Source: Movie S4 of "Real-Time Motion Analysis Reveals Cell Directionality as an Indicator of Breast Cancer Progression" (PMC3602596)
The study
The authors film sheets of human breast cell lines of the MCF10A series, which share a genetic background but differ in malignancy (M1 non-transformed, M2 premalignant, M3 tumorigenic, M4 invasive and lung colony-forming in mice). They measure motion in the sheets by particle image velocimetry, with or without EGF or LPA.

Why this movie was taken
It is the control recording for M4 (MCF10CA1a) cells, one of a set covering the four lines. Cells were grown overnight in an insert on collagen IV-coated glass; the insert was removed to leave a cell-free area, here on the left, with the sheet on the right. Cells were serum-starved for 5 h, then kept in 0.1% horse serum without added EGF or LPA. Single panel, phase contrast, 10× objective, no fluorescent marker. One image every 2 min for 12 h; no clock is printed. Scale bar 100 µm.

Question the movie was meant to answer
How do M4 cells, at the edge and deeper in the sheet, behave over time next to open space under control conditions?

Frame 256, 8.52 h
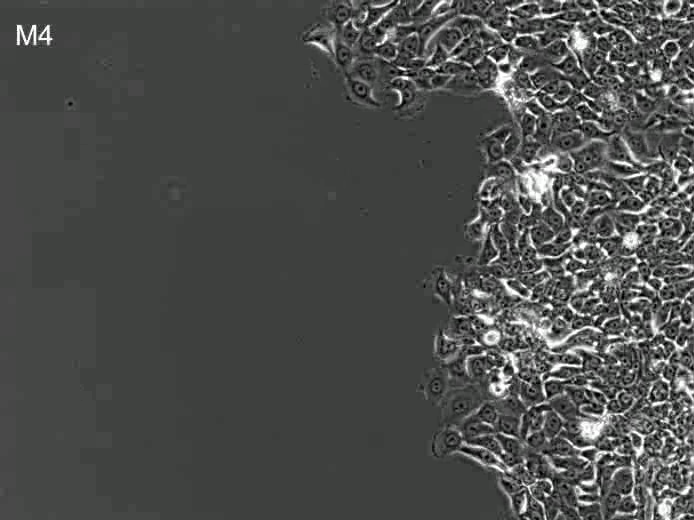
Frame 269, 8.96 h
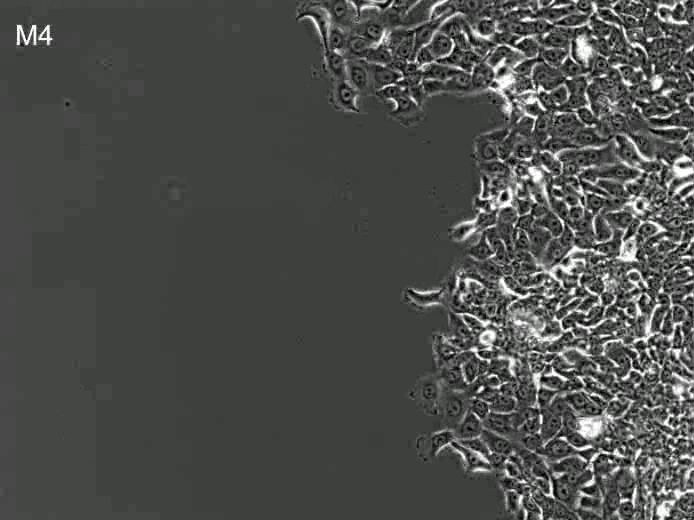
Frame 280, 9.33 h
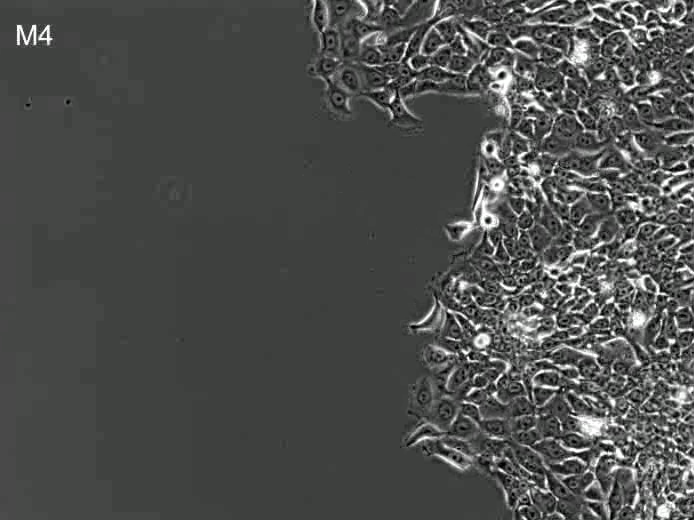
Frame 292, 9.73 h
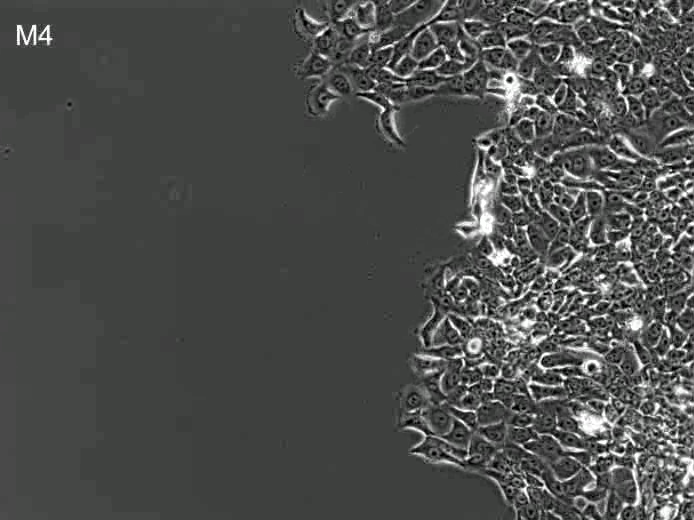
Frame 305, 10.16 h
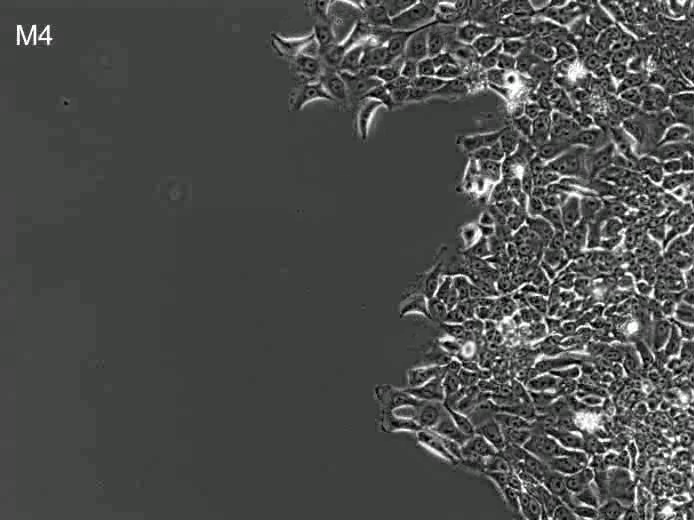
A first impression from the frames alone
Four neighbouring edge cells enter mitosis within about half an hour in one row parallel to the free edge. Seen: four cells in a line round up between about 9.03 and 9.39 h, and each later becomes paired. The two upper cells round first, then the one at the spindle's base, then the one below. This happens in starved cells without added EGF, on a stretch of margin that had been nearly still and tense-looking for hours, while most other edge cells are not dividing. Established: stretch can trigger epithelial cells waiting in G2 to divide, and siblings can stay loosely synchronous. Inference: the cluster could be a clone, a local response to tension, or chance. The roughly ordered timing along the row makes a locally passed cue worth testing.

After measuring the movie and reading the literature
A cluster of edge-cell divisions, possibly just chance
Four cells near one stretch of a cancer-cell sheet's edge really do divide within about half an hour, but mapping 38 divisions in the movie does not show that such a group exceeds chance, and the tense edge suggested as the trigger had relaxed beforehand.

What cannot be shown comes first. Whether these four divisions share a cause is untested: there is no lineage, cell-cycle or tension reading and no perturbation, and the main clustering test detects a planted group of four only 32% of the time. What follows concerns one M4 movie.

The observation holds. All four named cells round between frames 267 and 281, and each becomes two between about 282 and 293. They form a loose line 10-48 px behind the edge, 50-80 um apart, with unrounded cells between. The middle cell goes first, so the order gives no evidence of a travelling signal. The nearby spindle cell rounds too but respreads without visible division.

Is the group unusual? I accepted 38 mitoses by detector and eye. Shuffling their times over the observed places gives a group of four within 70 px and 30 min in more than a fifth of trials. Some tests point the other way: the tightest margin-only window gives 0.044-0.105 by shuffling and 0.007-0.014 against uniform scatter; one wider pair count gives 0.042; and 140-min windows, with one uncertain event added, give as low as 0.006 in image coordinates, but 0.07-0.11 relative to the edge. These windows were chosen after seeing the cluster and are uncorrected. Chance is sufficient, not proven, and local enrichment of cycling cells is the main rival. M4+LPA, the only companion that could be counted, has at most three of 12 grouped, under stricter settings that recover 33 of 38 main-movie events.

The suggested mechanical cue fits poorly. The strand tip retracts, a cell there divides, the arched pocket closes and the edge spreads before the burst. The straight bright line grows while the cells round. The margin moved about 9 um per hour against 27 lower down, and had eight earlier roundings, two uncertain, so it was neither still nor division-free. A delayed effect of spreading is not excluded.

The paper reports mean mitotic rates, including M4 in control medium, without a significant EGF effect. Figures 1-4 show displacement, speed and direction averages, none mapping divisions. My division rate is far above the printed one, unexplained. The nearest paper opened, PMC7498264, shows division pulses and a rapidly cycling boundary in MDCK sheets; only this single small group is left as new. It is low priority unless division maps from several M4 movies show the same excess.

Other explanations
(a) Local enrichment of cycling cells at this edge without a signal between them, about 22%. For: 8 earlier roundings on the stretch; possible 140-min excess. Against: weak once positions are taken relative to the moving edge.
(b) Clonal timing, about 9%. For: established that sister cells keep similar timing. Against: cells are 50-80 um apart with others between; births mostly predate the movie, so untestable here.
(c) Mechanical trigger from the taut strand, about 6%. Untested: no tension or perturbation data. Against: strand tip retracts, a cell there divides at 212-220, the pocket closes by about 226 and the edge spreads by 250-262, before the burst. The straight bright line lengthens while cells round, so looks like a consequence. Not excluded: delayed effect of the spreading.
(d) Cue from two rounded cells and bright debris just inside the row at 234-264, about 3%. Precedes by 30-60 min; death not proven.
(e) Non-mitotic rounding or compression artefact: rejected for the four; true of the spindle cell.

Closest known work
Nearest: PMC7498264 (passages read), MDCK sheets released from stencils: a tissue-wide division pulse after release, a rapidly cycling boundary zone after about 12 h, coordinated cell-cycle dynamics. Same: divisions enriched and partly coordinated in an expanding sheet. Differs: MDCK, serum, millimetre and hour scales. What is left as new: one four-cell group within 28 min in starved M4, not shown to exceed chance.
PMC10530101 (passages read): states that stretch promotes mitosis through Piezo1 and ERK, and links Piezo1 to EGFR. Same: a possible route without added EGF. Differs: no free-edge cluster in the passages read.
Abstracts only: PMC8933001, an ordered mitotic wave in fly sensory precursors (ours is not ordered); PMC6131553, keratinocyte sheets after serum deprivation and re-stimulation (none here).

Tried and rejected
The first parallel detector run returned nothing and was replaced. Ring template alone was too permissive (1057 tracks of 5 or more frames), so brightness filtering and eye-sorting were used. The census is incomplete: one rounded cell at frame 234, an uncertain mitosis, was missed and added only for a check. Stricter settings recovered 33 of 38. Ordered wave, and spindle cell as a fifth division: rejected. M1 and M3 censuses: abandoned, mostly interphase cells or debris. Lineage tracing not attempted; blind second scoring not done.

